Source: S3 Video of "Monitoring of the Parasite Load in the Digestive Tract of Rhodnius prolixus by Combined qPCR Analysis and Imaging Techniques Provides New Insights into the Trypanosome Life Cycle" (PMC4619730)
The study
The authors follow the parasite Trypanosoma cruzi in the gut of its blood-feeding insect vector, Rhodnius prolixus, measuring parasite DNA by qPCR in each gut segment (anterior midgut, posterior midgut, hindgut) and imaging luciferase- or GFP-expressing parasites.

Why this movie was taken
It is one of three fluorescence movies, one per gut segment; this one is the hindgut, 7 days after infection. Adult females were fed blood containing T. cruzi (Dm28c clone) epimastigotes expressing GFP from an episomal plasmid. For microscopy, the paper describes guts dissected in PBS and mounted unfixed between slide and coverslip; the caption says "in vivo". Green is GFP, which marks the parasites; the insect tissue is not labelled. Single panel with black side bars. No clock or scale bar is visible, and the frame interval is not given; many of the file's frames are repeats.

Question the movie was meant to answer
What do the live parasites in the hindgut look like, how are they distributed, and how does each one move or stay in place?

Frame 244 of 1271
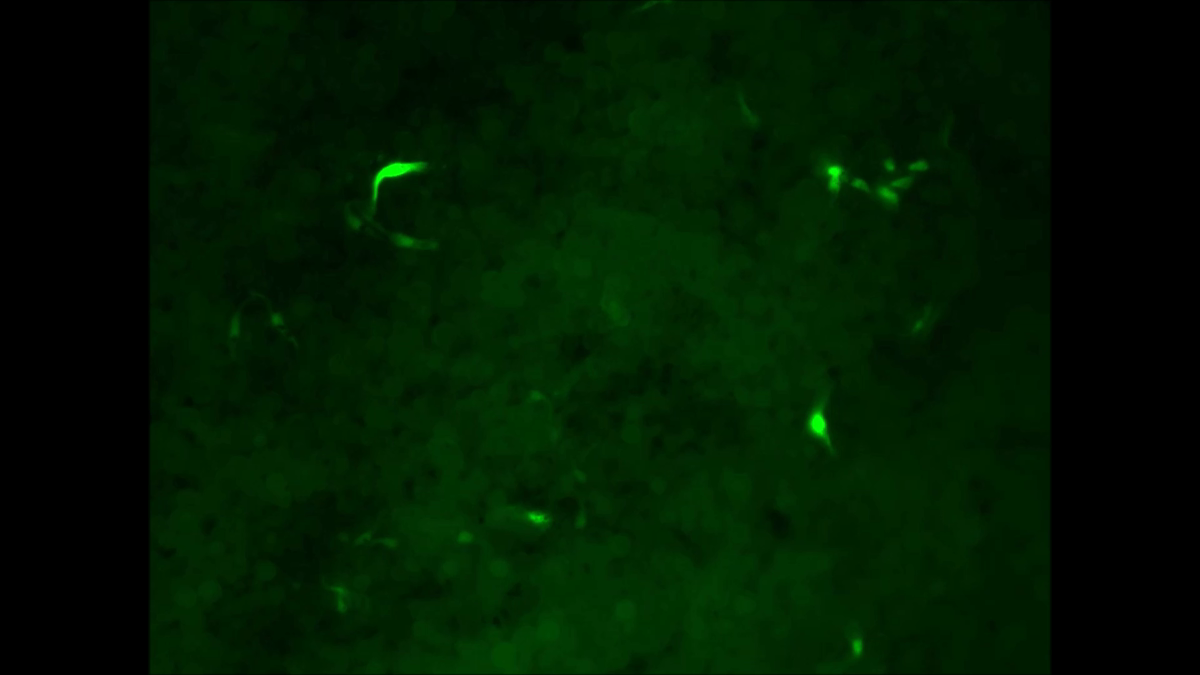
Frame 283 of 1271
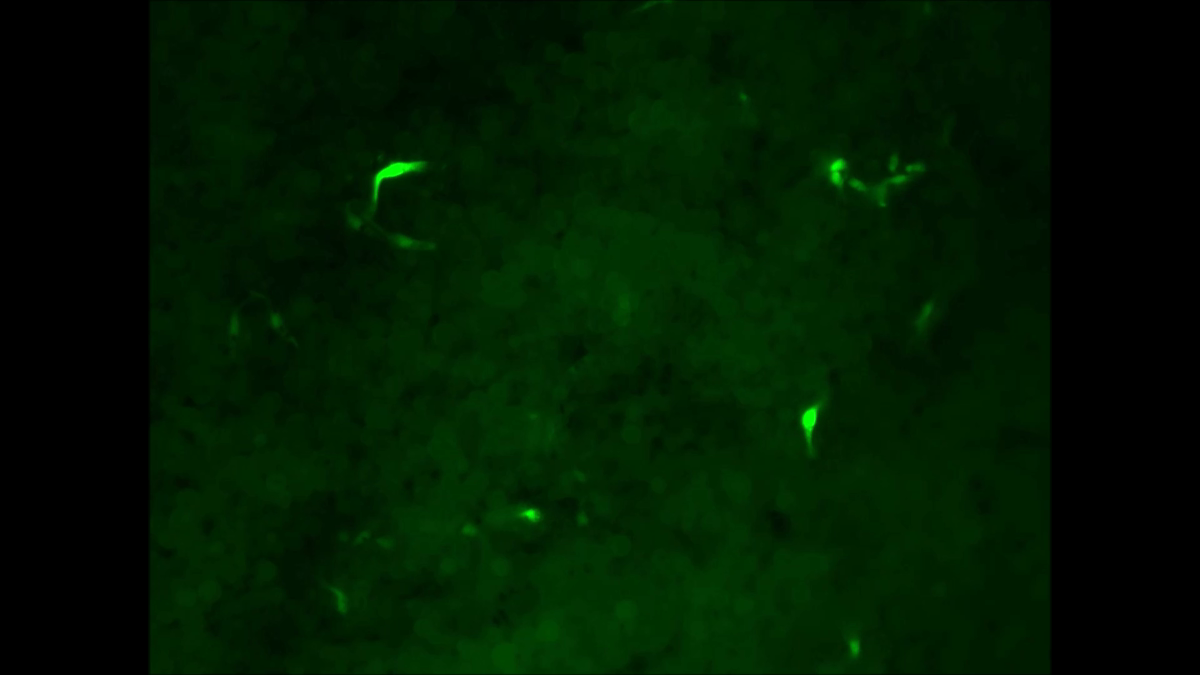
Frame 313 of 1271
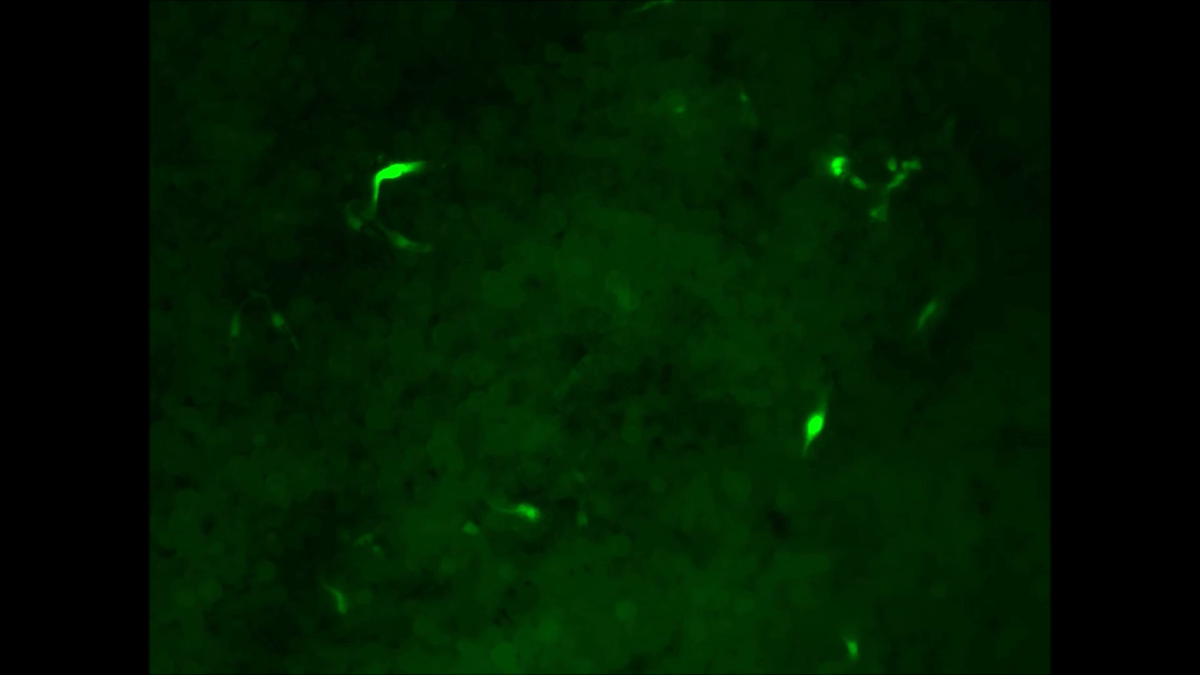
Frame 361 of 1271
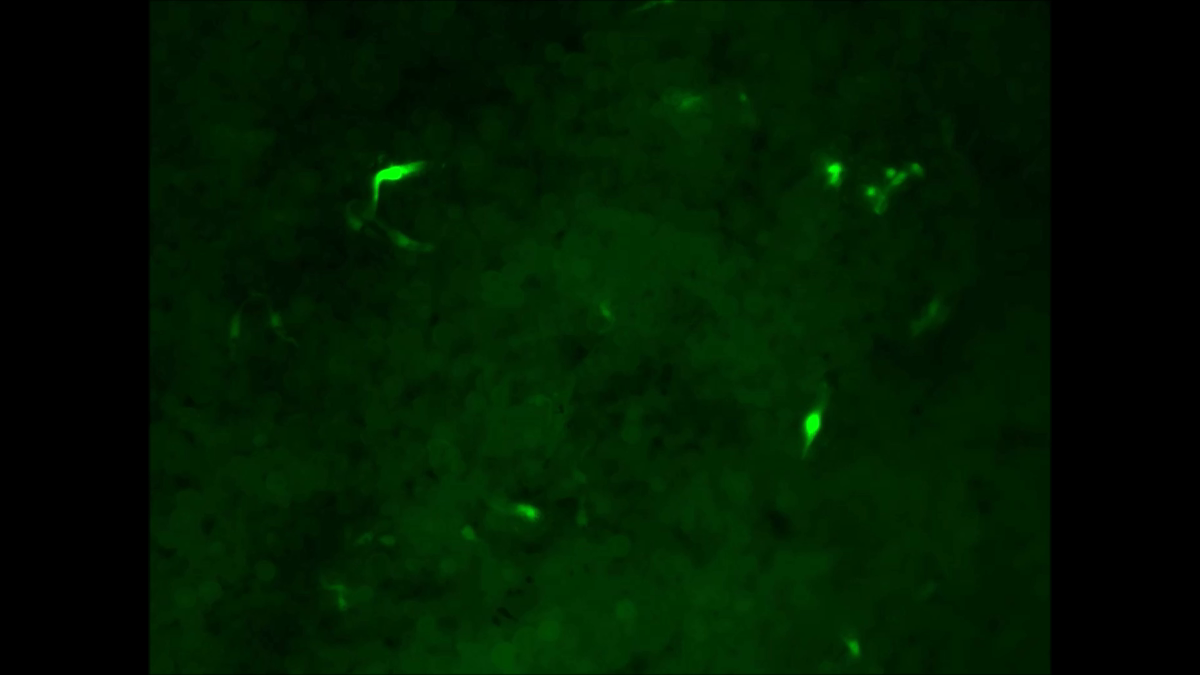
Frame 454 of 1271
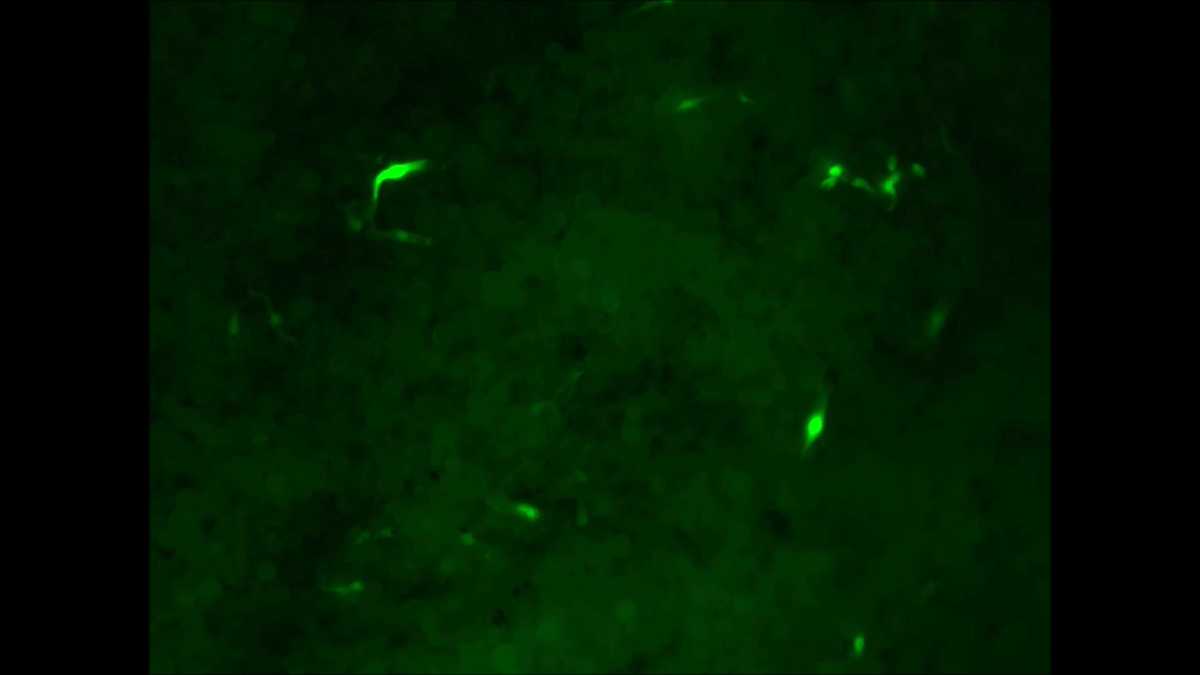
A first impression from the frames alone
One parasite arrives, holds one spot for hundreds of frames, shifts away, drifts back, then swims off. Seen: a blur slides in by about 211 and sharpens to a compact body by 217. The body keeps one position to about 832, moves two to three body lengths by about 913-937, returns toward its old spot by 1162-1189, then continues past it by 1225 and is gone by 1261. It leaves on the side opposite its entry. Known: epimastigotes can attach by the flagellum to the rectal cuticle. Inference: this single record of arrival, residence, excursion and departure suggests that retention is reversible and graded, with an intermediate state between anchored and free, rather than a one-way switch. Identity is weaker while the cell is blurred, and attachment itself is not resolved.

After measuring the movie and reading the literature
Gut parasite parks, backs out, later leaves
In a dissected kissing-bug hindgut, one Trypanosoma cruzi cell comes into view, stays almost motionless for nearly half the movie, moves backward, lingers and then leaves thin-end first; how it was held is not shown, and a swimmer temporarily wedged in place explains it at least as well as a new grade of attachment.

What cannot be tested comes first: this movie resolves neither contact with a surface, nor depth, nor flagellar beating, and the finding rests on one cell of 11 resident spots.

Trypanosoma cruzi epimastigotes swim flagellum-first and, in the bug's hindgut, can anchor by the flagellum. The first reader saw a cell arrive, stay, shift, return and leave, and proposed a graded state between anchored and free. The sequence is real, with two corrections; the proposed state is not shown.

The cell is a blur at 193-202 and compact by 214. It crept about 12 pixels until about 292, then stood still through 832, standard deviation 0.4 pixel over 70 distinct images, steadier than all four tracked neighbours. Change between images is greatest at its thin end, above the opposite side in 64 of 68 steps. However, one of three empty patches flickers as much, so this hints at an active flagellum without proving one.

At 841 it moved off with its thin end trailing, reaching 66 pixels, about two bright-body lengths, by 922. It is undetected at 952-973, so identity across the gap is probable, not certain. It drifted partway back, paused 24 pixels short, passed its old spot at about 15 pixels and left thin-end first.

The leading reading, about 40%, is a swimmer wedged in a confined place that backed out. T. brucei in tsetse do this in narrow folds. Two rivals are close. Flagellar adhesion, perhaps with a membrane tether: cultured T. cruzi dragged by flow return near their origin, though this cell's return fell short. Or a disturbance of the mount: a dim neighbour vanished at the same step and four of six other cells moved unusually far for themselves, in different directions. Vertical tissue motion was not excluded.

In the posterior-midgut movie, one of three inspected transient spots shows a cell that arrives, lingers and moves on without a clear retreat; another shows a body staying put while its flagellum changes position. No full repeat was found in either movie.

The paper says many hindgut cells are flagellum-attached, citing this movie, and the passages read do not describe this event. Fig 7Q shows debris around day-7 parasites. Reversible attachment is already in a review. What is left is one T. cruzi example of a known kind of behaviour, and a reminder that immobility alone does not show how a cell is held. Beat-rate imaging of labelled flagellum and cuticle would decide.

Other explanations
(1) Reversible flagellar adhesion, including a membrane tether: ~0.25. For: the source authors say many hindgut cells are flagellum-attached; cultured epimastigotes dragged by flow stay tethered and return near their original position when flow stops. Against: body locked while the thin end flickers (weak after); return stops ~24 px short and passes the old spot at ~15 px. (2) Passive shift by flow, pressure or local tissue motion at ~841-930: ~0.25, possible as trigger of any reading. For: neighbour vanishes at the same step; 4 of 6 other cells are at or above about the 90th percentile of their own usual shift; vertical tissue motion not excluded. Against: directions differ, V moves only 2.9 px, the later exit is directed. (3) Body or posterior adhesion with free flagellum, as in T. carassii: ~0.1. One S2 cell near (385,615) keeps its body in place while its flagellum changes position at about 297-343, so a held body with a moving flagellum occurs; how it is held is unseen. (4) Different cells before and after the gap at 952-973: ~0.1, a separate question that overlaps the others; the track is continuous at onset and similar after 982, but the gap is real.

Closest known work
Nearest: PMC5570225 (passages opened): T. brucei in tsetse are halted in confined spaces, get stuck in narrow folds, reverse flagellar waves and back out. Same: stop, retreat, new path. Left as new: only that one T. cruzi cell in a Rhodnius hindgut shows a similar path, without resolved beating. PMC10032539 (passages opened): T. cruzi epimastigotes under flow are dragged on membrane nanotubules and return near the original position; same species, but in vitro, imposed flow, fuller return. PMC10734937 (passages opened): review separating transient adhesion from stable attachment and calling attachment in some cases reversible, so the reader's 'reversible and graded' is an existing idea. PMC11520290: Crithidia adhere, then attach stably; one of a pair typically detaches and swims away; in vitro. PMC6759355: T. carassii anchors by its posterior end with free flagellum and swims backward; fish. PMC4636178: T. cruzi epimastigotes alternate persistent and tumbling motion; free cells. PMC6544316: adhesion to rectal cuticle strengthened later, detachment upon metacyclogenesis; not live tracking.

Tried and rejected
Repeated frames or splice: rejected, new images come regularly and the track is continuous at onset. Stage drift: horizontal tile shifts <=0.2 px; vertical untested because the injected control recovered only the horizontal shift. Full-frame drift values of 1-2.6 px not relied on. First tracking run printed nothing, rerun; neighbour table there crashed and was redone in a check. Full return to the old spot: rejected. One common flow direction: not supported. Rise of the lower-neighbour signal at 871-901: the focal cell lies in that window. Flicker as proof of beating: withdrawn after the empty-patch control. My earlier 'no repeat' for S2 was based on sampled frames; now narrowed to one partial repeat.

